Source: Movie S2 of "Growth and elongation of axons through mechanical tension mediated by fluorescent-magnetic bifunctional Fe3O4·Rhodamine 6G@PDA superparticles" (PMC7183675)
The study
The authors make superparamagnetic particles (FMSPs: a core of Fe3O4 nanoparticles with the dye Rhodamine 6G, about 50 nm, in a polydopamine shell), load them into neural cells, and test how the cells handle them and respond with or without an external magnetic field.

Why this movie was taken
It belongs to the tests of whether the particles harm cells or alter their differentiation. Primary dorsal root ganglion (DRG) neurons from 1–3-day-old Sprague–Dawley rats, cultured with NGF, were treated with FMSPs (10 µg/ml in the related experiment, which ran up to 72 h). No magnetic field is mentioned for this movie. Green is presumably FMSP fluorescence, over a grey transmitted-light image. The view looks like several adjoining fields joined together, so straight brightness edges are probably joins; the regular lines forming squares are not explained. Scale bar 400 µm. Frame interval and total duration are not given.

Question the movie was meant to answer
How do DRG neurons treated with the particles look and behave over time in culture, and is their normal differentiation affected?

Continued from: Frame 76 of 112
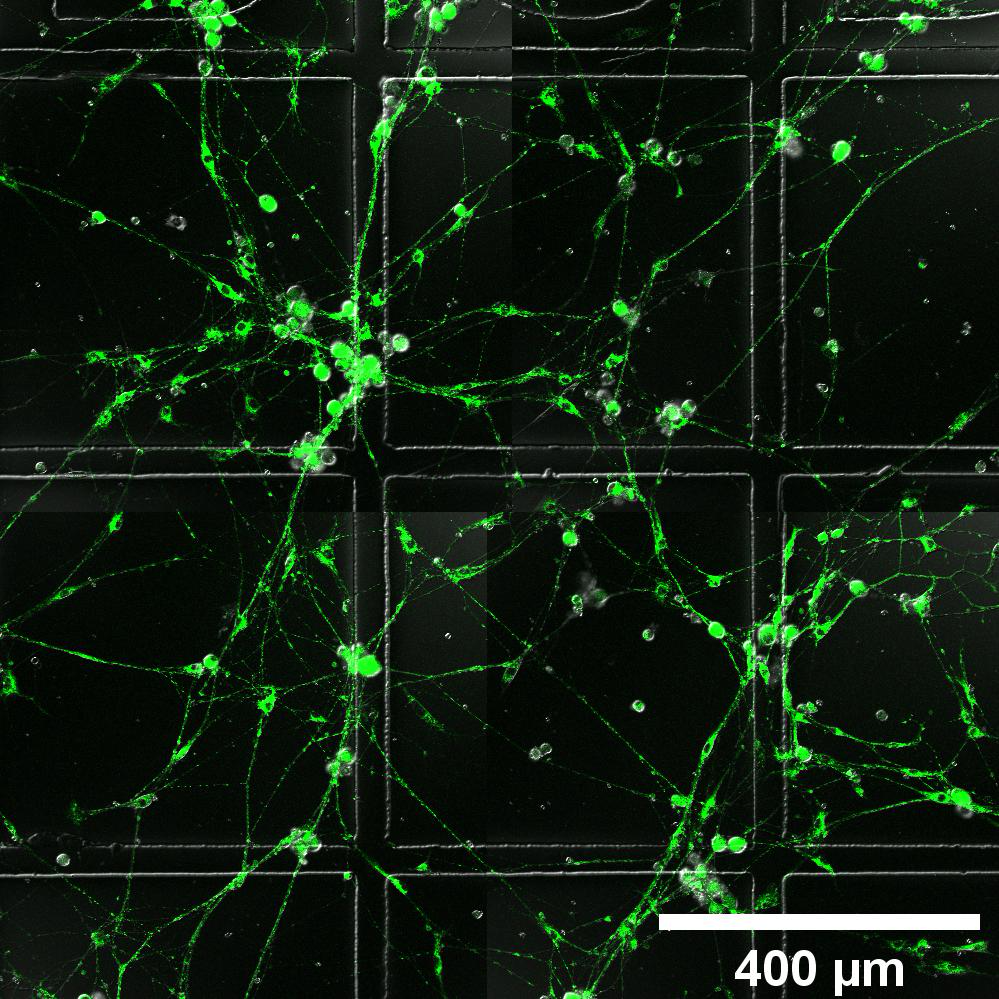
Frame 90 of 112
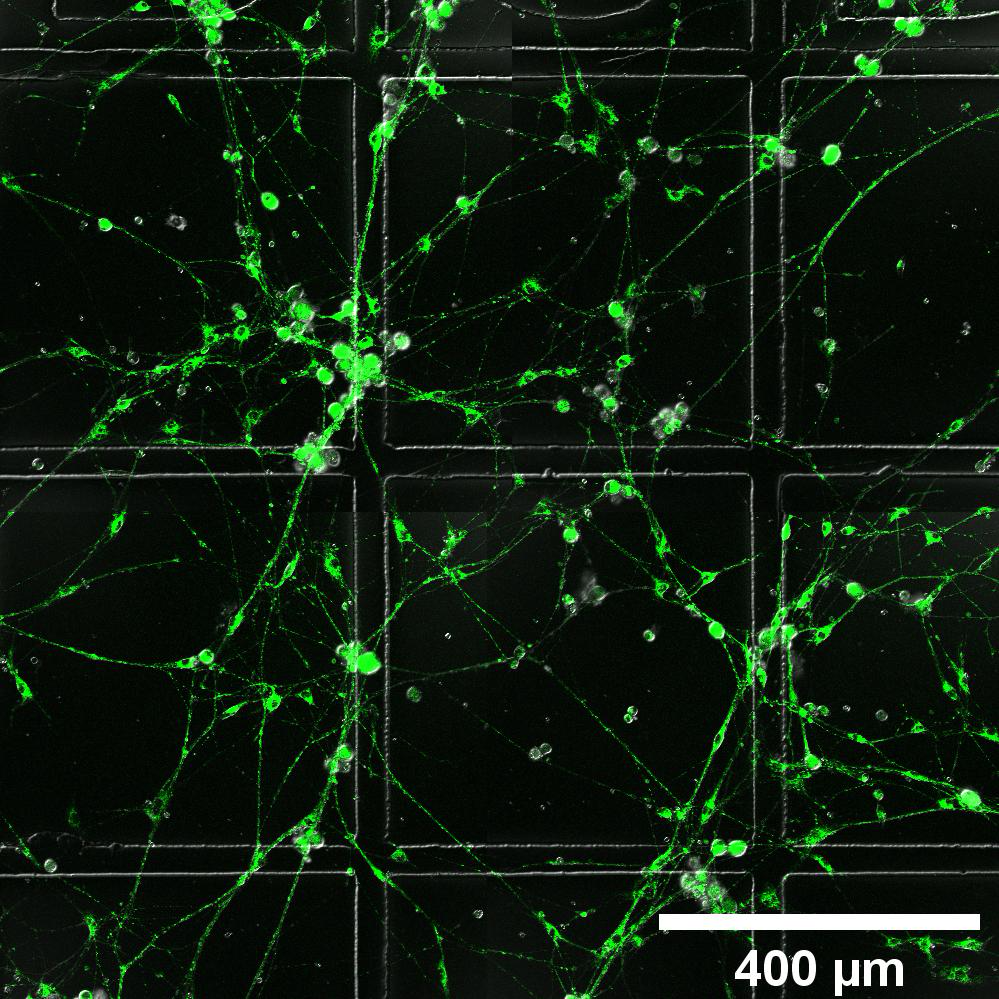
Support cells enter a cluster of divisions and leave the neuronal tracks as well as using them, while loaded somata and main fascicles stay in place. The fascicle descending to the large upper clump had been bowed around an elongated, speckled cell. That cell suddenly balls up and soon appears as two bodies, and the fascicle straightens in the same frame, by roughly 30 µm. The timing suggests that the spread cell was pulling on the axons and let go when it rounded. The axons remain continuous.

Left of the clump, another loaded cell rounds and splits within about four frames. Right of it, a bipolar cell at a bundle's end balls up late, as does a weakly marked cell in the open area below centre; mitotic entry or injury could explain these.

In the upper middle, a speckled cell emerges from a group of somata, crawls onto open substrate and ends as a crescent around a dark centre, so cargo has not blocked motility.

In the upper right, the thin growing process advances about 40 µm more and ends in a small forked tip, like a growth cone.

Of the two small spheres, one stays round and the other becomes a doublet without re-spreading, so failed or late division and death both remain possible.

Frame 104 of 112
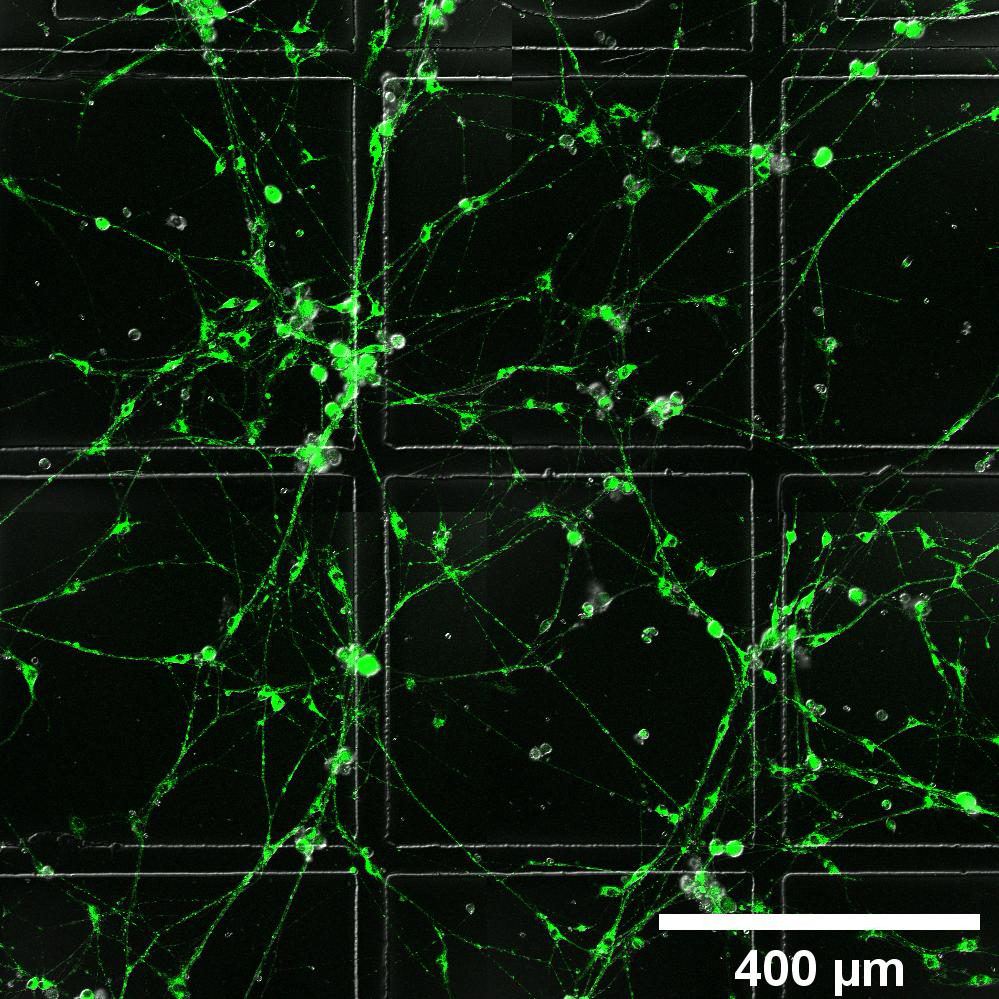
Support cells complete divisions and resettle on the neuronal scaffold, and the loaded somata and main fascicles persist. The cell that balled up on the bundle right of the large upper clump lengthens and resolves into two speckled bodies about 35 µm apart along the same line. This favours mitosis over the injury I left open, with both probable daughters reattaching along the axons. The weakly marked cell below centre also splits in two, another cell beside the bundle above the right-hand clump rounds and divides, and the earlier pairs left of the upper clump flatten into separate cells. Division is therefore widespread among loaded and weakly loaded cells.

In the upper right, the thin process extends another 55 µm or so across open substrate, with FMSP signal concentrated in its last stretch. That is probably a growing neurite carrying particles toward its tip, as vesicle transport would do.

The crescent-shaped cell draws into a compact, pointed form and shifts about 35 µm, as a crawling cell does when it repolarises its actin.

The second small sphere becomes a doublet after staying round far longer than the dividing cells nearby, and the first doublet drifts about 30 µm. Neither re-spreads, so failed division after detachment, or death, is likely there, but it remains local.

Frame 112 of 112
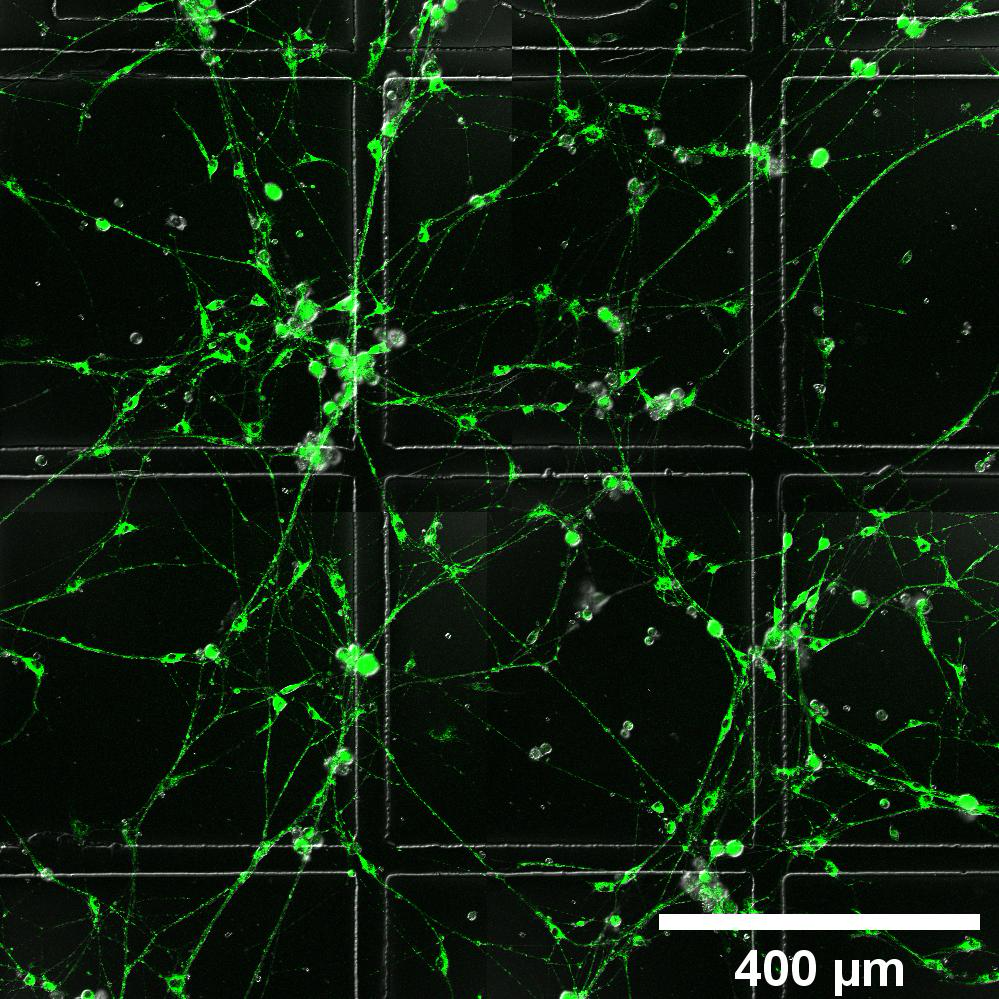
Loaded neurons end the movie with their somata seated and main fascicles continuous, while one probable neurite is still growing and support cells keep trafficking. In the upper right, the thin process advances about 20 µm more and its end swells into a small FMSP-bright bulb, consistent with particle-carrying vesicles gathering in a growth cone, though a stalling tip would also swell.

In the upper middle, the pointed, speckled cell on open substrate crawls about 20 µm and joins the diagonal fascicle, so leaving the axons was reversible. It probably re-adhered to the neurite surface and its glia.

In the open area below centre, one of the two weakly marked daughters quickly flattens into a broad, faint sheet, as expected when a cell rebuilds adhesions and lamellipodia after mitosis. The probable daughters right of the large upper clump stay separate and attached.

The two small doublets never re-spread, and one drifts another 20 µm, so detachment or death remains likelier there.

Overall, the movie argues against widespread acute toxicity and shows that processes can still grow in loaded cultures. Normal differentiation remains unproven without lineage markers, untreated controls and a known duration.

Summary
Newborn rat sensory neurons maintain a scaffold of seated somata and long neurite fascicles, on which probable Schwann cells and fibroblasts crawl, divide and align. At frame 1 the network is already built and FMSP signal fills many somata and speckles neurites and support cells. Speckles around dark, probably nuclear centres suggest endosomal or lysosomal storage. From about frame 18 to 98, at least eleven support cells round up, form paired bodies within roughly 4–10 frames and in most cases visibly re-spread, most simply explained as mitosis with particles reaching both daughters. A view shift at frame 48 is not migration. Above the densest right-hand clump, one loaded cell withdraws a curved process (frames 1–40) while a second grows from about 100 µm (frame 15) to 230 µm (frame 62), forks and contacts a neurite. In the upper right, a thin, FMSP-carrying process grows about 150 µm (frames 66–112) behind a growth-cone-like tip. A bowed fascicle straightens at frame 85 as the cell spread on it rounds for division. Losses stay local: two detached cells that become doublets without re-spreading. Real times are unknown; if rounding lasts about an hour or less, as in many mammalian cells, the movie probably spans most of a day.

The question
The movie answers this partly. FMSP-marked neurons keep their somata and main fascicles from frame 1 to frame 112, without widespread beading, retraction or detachment, so gross acute toxicity is unlikely over this unknown duration. Marked support cells still move and probably divide throughout, and processes still elongate and branch (frames 5–76 and 66–112). The upper-right process is probably neuritic; the one by the right-hand clump may be glial. Normal differentiation is not shown: the network existed at the start, and there are no lineage markers, untreated cells or clock. Whether the signal is internal particles, surface particles or released dye also remains open.

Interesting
1. The area carrying clear FMSP signal rises steadily from about 2.4% to 4.2% of the view, mostly as speckled support cells along axons, despite repeated probable divisions, which should dilute particles between daughters. Continued uptake, transfer from neurons or debris, immigration and cell compaction could contribute. Daughters often inherit nanoparticles unequally (PMC7671523). Confidence: high for the increase, low for the cause. Test: wash out FMSPs, then track S100/SOX10-reporter cells with EdU and per-cell particle signal.

2. Axon bundles change shape with the cells on them: a fascicle straightens the moment its spread cell rounds (frame 85), and neurites right of the large upper clump converge by frame 43, then look looser at frames 90–112. In olfactory axons, adhesion and tension compete to zip and unzip shafts (PMC5478281); support cells may supply some of the tension here. Confidence: moderate. Test: cut or ablate single spread cells by laser while imaging an axonal membrane label, with and without glia.

3. The upper-right process ends with an FMSP-bright bulb at its tip. Transport into a growth cone would explain it, and the authors report such accumulation in a companion movie; a stalling end would look similar. Confidence: high for the growth and the bright tip, low for transport. Test: fast imaging of single particles in neurites with a lysosomal and a tubulin label.

